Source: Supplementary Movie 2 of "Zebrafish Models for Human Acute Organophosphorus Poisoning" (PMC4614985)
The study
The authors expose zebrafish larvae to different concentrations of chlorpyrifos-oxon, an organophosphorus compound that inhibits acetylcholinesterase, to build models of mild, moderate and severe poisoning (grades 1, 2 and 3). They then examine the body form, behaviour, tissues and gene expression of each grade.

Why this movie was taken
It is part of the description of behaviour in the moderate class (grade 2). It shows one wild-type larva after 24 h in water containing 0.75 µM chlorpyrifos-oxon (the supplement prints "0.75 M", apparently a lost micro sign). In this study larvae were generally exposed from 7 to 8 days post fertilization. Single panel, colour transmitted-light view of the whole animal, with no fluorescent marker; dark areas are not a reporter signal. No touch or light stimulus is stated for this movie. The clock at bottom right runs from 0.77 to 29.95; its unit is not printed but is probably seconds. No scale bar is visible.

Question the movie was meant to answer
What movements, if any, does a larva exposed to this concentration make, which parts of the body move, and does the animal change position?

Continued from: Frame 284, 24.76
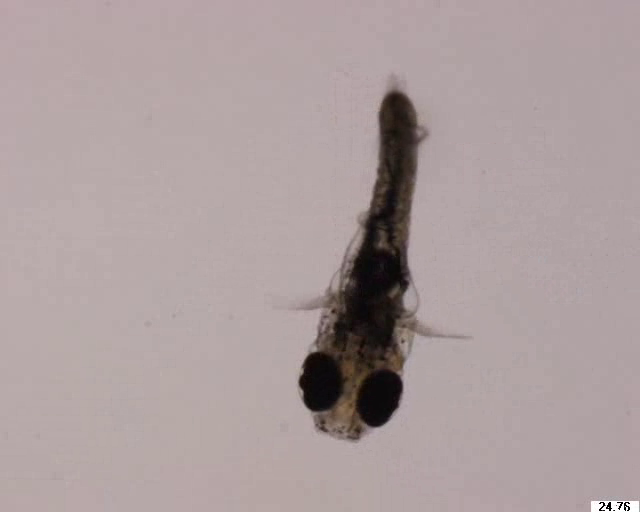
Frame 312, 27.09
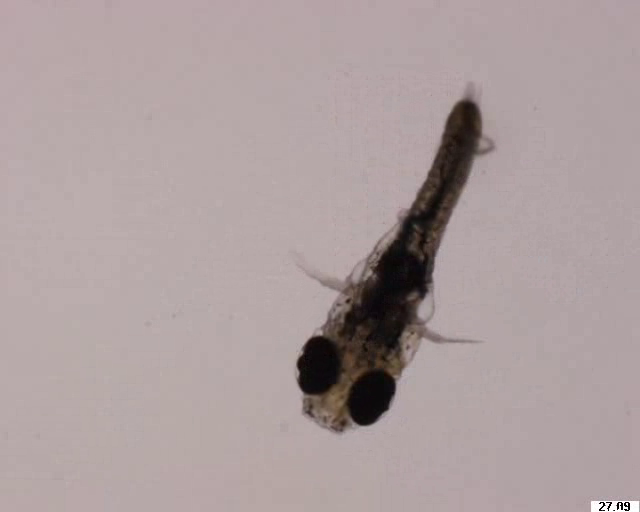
The fin motor circuit fires another full bout, about 1.3 clock units after the one at 24.2. Both pectoral fins swing tailward until 25.4, then blur headward from 25.50 to about 26.0; at 25.76-25.90 they are briefly easier to follow but still headward, so the drive may wax and wane within the bout. The fins are sharp by about 26.1 and drift tailward together until 27.09, repeating the slow recovery seen before touch. The fin drive has therefore returned to its earlier form, at a gap shorter than any before touch, and the fin junctions show no exhaustion. The snout again changes shape during the bout, probably from jaw movement.

The body turns about 16°, faster than before the bout at 24.2 although the probe left over three units ago. Water stirred by the probe should be slowing by now, so it explains this turn poorly on its own. The turn is also no faster during the bout than between bouts, so it does not come from individual strokes. Uneven drag from the extended fins, room currents or the slowly straightening tail remain possible. The head moves tailward by 1-1.5% of body length around the bout. The axial muscles add no stroke; the tail is now only slightly bent and its tip remains curled.

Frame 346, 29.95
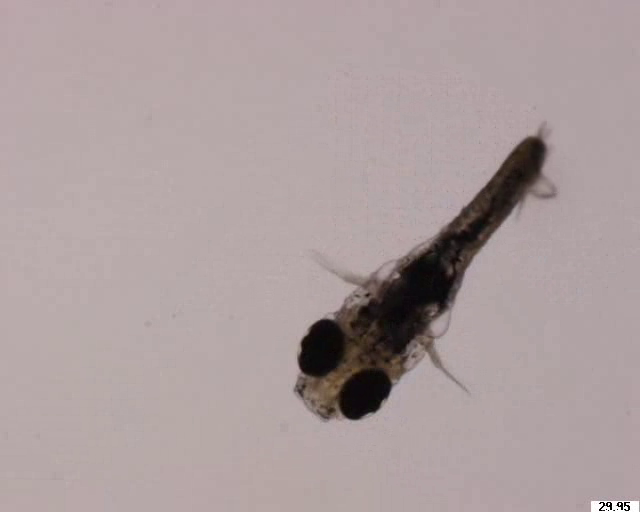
The fin motor circuit fires two more full bouts, beginning at about 27.8 and 29.3. In each, both pectoral fins blur headward for about 0.4-0.5 units. After the first they are sharp by 28.26 and drift tailward until 29.2; after the second they reappear headward near 29.8 and are still headward at 29.95, so recovery is unfinished. The gaps between bouts are now about 2.3 and 1.4 units, within or a little below the range before touch. The fin junctions therefore probably keep enough responsive receptors for repeated firing, despite any lingering acetylcholine, and touch has not durably suppressed the drive. The snout changes shape with both bouts, probably from jaw movement.

Each bout shifts the head tailward by about 1% of body length. The body turns another 16°, with no large step at either bout, so drift or steady uneven drag remain likelier than individual strokes. The tail loses most of its remaining bend and ends nearly straight in line with the trunk, its tip still blunt. Such slow straightening is not a stroke; it could be easing axial tension or body roll, but it argues against a fixed sideways deformity. Overall, this larva retains fin bouts, probably jaw movements and a slow backward creep, but does not swim. In other work, larvae of this moderate grade have hypercontracted axial muscle fibres (PMC4882348), which could explain the dissociation, though the movie does not show the fibres.

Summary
In the larva's motor circuit, hindbrain and spinal neurons drive motor neurons that release acetylcholine onto fin and axial muscle. Chlorpyrifos-oxon blocks acetylcholinesterase, so transmitter should linger at these synapses, although the movie cannot show this directly. The two outputs behave differently. Both pectoral fins fire in abrupt bouts, blurred headward for about 0.4-0.5 clock units, and then drift tailward together over a second or more, if the clock is in seconds. Seven bouts precede the probe (1.61, 3.39, 5.07, 7.77, 11.06, 13.42 and about 15.7). Each shifts the body tailward by about 1-1.5% of its length, and the snout changes shape with the bouts, probably because the jaw moves. The axial muscles make no visible swimming stroke; the tail stays bent with a curled tip. A probe enters at 16.71, pushes the larva by 18.40 and turns it around 19.66 and 20.76-21.01, with no recognisable escape. The fins make brief strokes from 21.35 and fire full bouts again at about 24.2, 25.5, 27.8 and 29.3, while the tail slowly straightens. Fin drive thus persists without swimming. Other work describes hypercontracted axial fibres in this moderate grade (PMC4882348), a likely cause that the movie itself cannot confirm.

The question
The movie answers most of this. The larva moves its pectoral fins spontaneously: they stand out at 0.77, are too fast to resolve at 11.06 and are still headward at 29.95. It probably also moves its jaw, since the snout outline and pigment spots shift during bouts more than the rest of the head does; slight head nodding could contribute. The trunk and tail make no swimming stroke, only slow or few-degree changes in bend. It does change position, but barely: a backward creep of about 7% of body length over the seven bouts before touch and a similar amount after it, plus slow turning of uncertain cause. The large displacements and turns (18.40, 19.66, 20.93) coincide with the probe and are probably imposed. The movie cannot exclude contractions hidden by blur or falling between frames, does not resolve heartbeat, and, being one larva without an untreated control, cannot show that the inhibitor caused this behaviour.

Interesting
First, the fins beat while the trunk does not. Axial hypercontracture may hold the trunk while the fin junctions tolerate excess acetylcholine better, or trunk drive may be lost centrally. At twice the concentration, in the companion movie, the larva seen from above makes no fin bout before the probe arrives, so fin drive may fail at a higher dose. I am confident of the dissociation but not its cause. Paired recordings from fin and axial motor neurons and muscles, with direct muscle stimulation, would separate these.

Second, fin-only bouts may serve breathing. In healthy larvae they are uncommon, but they increase in low oxygen, and mutants that sense hypoxia gulp water and beat their fins continuously (PMC4097112). Fin bouts with probable jaw movement would fit such a drive; general cholinergic excitation would too. Each bout probably hides several beats, so whether the fins alternate is unknown. I am fairly sure of the bouts and their slow paired return, and unsure of the mechanism. High-speed video with fin-muscle electromyography at different oxygen levels, before and after an oxime that restores the enzyme, would test it.

Third, head and flank contact evokes no recognisable escape, yet the tail bend deepens and then straightens at 20.76-20.93 and fades further by 29.95. The tail may be flexible rather than fixed, though roll contributes; my confidence is low. High-speed side and top views with calibrated touch, Mauthner-cell calcium imaging, and a muscle relaxant to see whether the bend disappears would help.

